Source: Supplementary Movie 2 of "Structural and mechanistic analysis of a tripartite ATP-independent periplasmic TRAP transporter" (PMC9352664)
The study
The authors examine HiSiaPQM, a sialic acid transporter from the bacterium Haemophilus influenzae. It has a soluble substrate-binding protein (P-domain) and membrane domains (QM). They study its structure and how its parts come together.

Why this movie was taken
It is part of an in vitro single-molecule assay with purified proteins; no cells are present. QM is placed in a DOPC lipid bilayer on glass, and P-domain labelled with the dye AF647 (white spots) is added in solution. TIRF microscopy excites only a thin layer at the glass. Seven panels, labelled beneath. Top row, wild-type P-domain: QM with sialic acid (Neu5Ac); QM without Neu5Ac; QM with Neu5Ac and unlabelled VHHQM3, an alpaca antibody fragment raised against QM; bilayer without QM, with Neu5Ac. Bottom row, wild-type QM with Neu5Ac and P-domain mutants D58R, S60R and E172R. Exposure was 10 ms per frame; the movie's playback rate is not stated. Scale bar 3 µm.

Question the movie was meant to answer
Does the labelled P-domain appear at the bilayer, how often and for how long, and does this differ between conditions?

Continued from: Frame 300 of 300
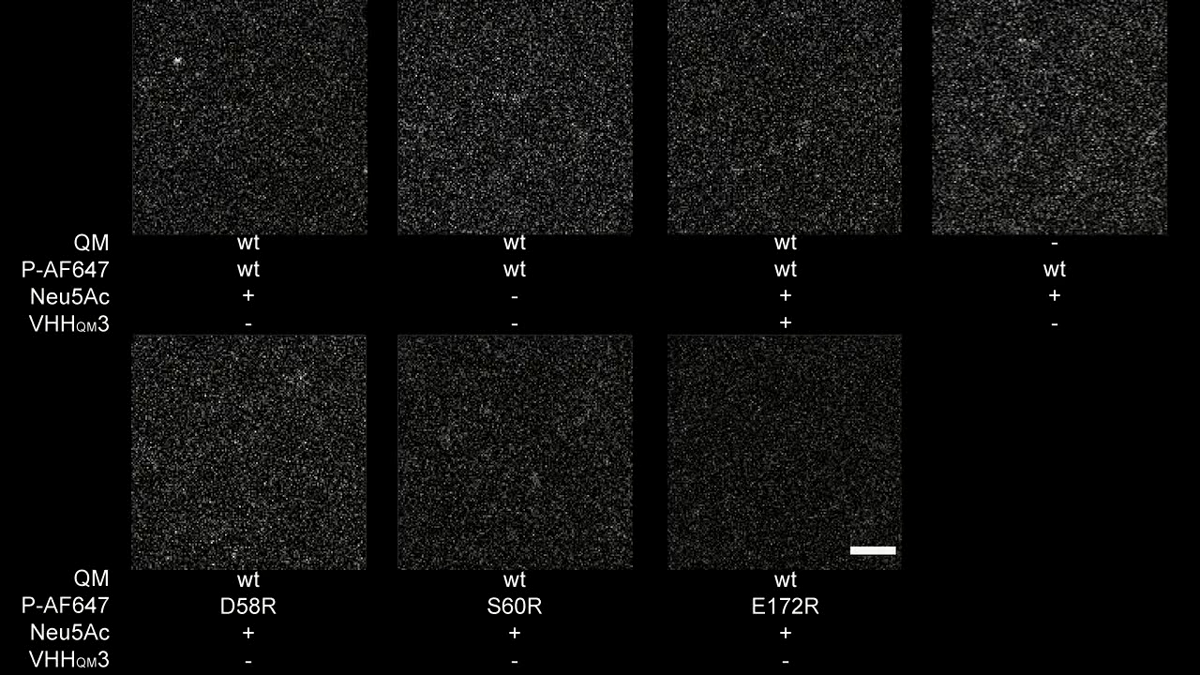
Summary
In *H. influenzae*, the P-domain captures sialic acid and hands it to QM, which other work shows imports it using a sodium gradient [PMC10774421]. This assay isolates docking; it does not show transport. Wild-type P began with about fifteen to twenty spots on QM bilayers, with or without Neu5Ac (frame 1; the movie spans about 3 s if exposures ran without gaps). Most were fixed to within tens of nanometres; a minority moved. Many stayed through frame 20 (0.2 s), and with Neu5Ac two lasted about 1 and 1.5 s. By frame 51 (0.5 s) few clear spots remained with Neu5Ac; arrivals briefly restored them at frame 81, but both wild-type fields were sparse by frame 184 (1.8 s). Bleaching of the starting population probably contributed. Later visits mostly lasted one to about 20 exposures. S60R held three compact spots, for about 0.2, 1 and 1.1 s; the last returned at its site for 0.3 s. D58R, E172R, VHHQM3 and the QM-free bilayer lacked such spots but carried weak, broad patches, some fixed for 0.2 to 3 s.

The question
The movie answers this partly. Labelled P appears at the bilayer as compact spots most often when wild-type P meets accessible QM: frames 1 and 20 show this most clearly. It occurs with and without Neu5Ac. S60R is intermediate in number, though not obviously in duration. D58R, E172R and VHHQM3 reduce compact docking strongly. Persistence alone does not prove docking, because weak patches about twice as broad also stay put, even without QM; they may be slow nonspecific attachment or slightly out of focus. Brightness alone does not prove it either: bright spots without QM moved (frames 139–166, 242–251). Apparent stays range from about 10 ms to over 1 s, but blinking, bleaching and stuck protein prevent true dwell times. One field per condition cannot settle Neu5Ac's effect, and late frames (184, 300) barely separate conditions.

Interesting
First, apo P seems to dock about as readily as P with Neu5Ac at the start of these fields. Later work found that open P prefers outward-facing QM and closed P inward-facing QM [PMC10774421], so apo P may be docking on a different QM state rather than competing for the same one. Confidence is moderate, since residual bound sugar is possible. Binding rates over many fields, with ligand-stripped P on QM locked in each state, would test it.

Second, some places are used repeatedly. With Neu5Ac, the upper-left site was lit from frame 1, faded by about frame 200, and at frame 259 a brighter P appeared about 0.1 µm away. Without Neu5Ac, the site of the brightest P lit again four times between frames 162 and 278, within about 0.2 µm. Clustered, immobile QM may be revisited, or stuck dyes may reawaken. Confidence in the recurrence is high, in its cause low. QM labelled in a second colour, plus washing out free P, would separate these.

Third, S60R gives few but compact and long-lived spots where D58R and E172R give none, suggesting that S60R attaches less often rather than more briefly. Confidence is low to moderate, as three spots are few and could be nonspecific. Affinity measurements, S60R without QM, and paired QM charge-swap mutants would test this.

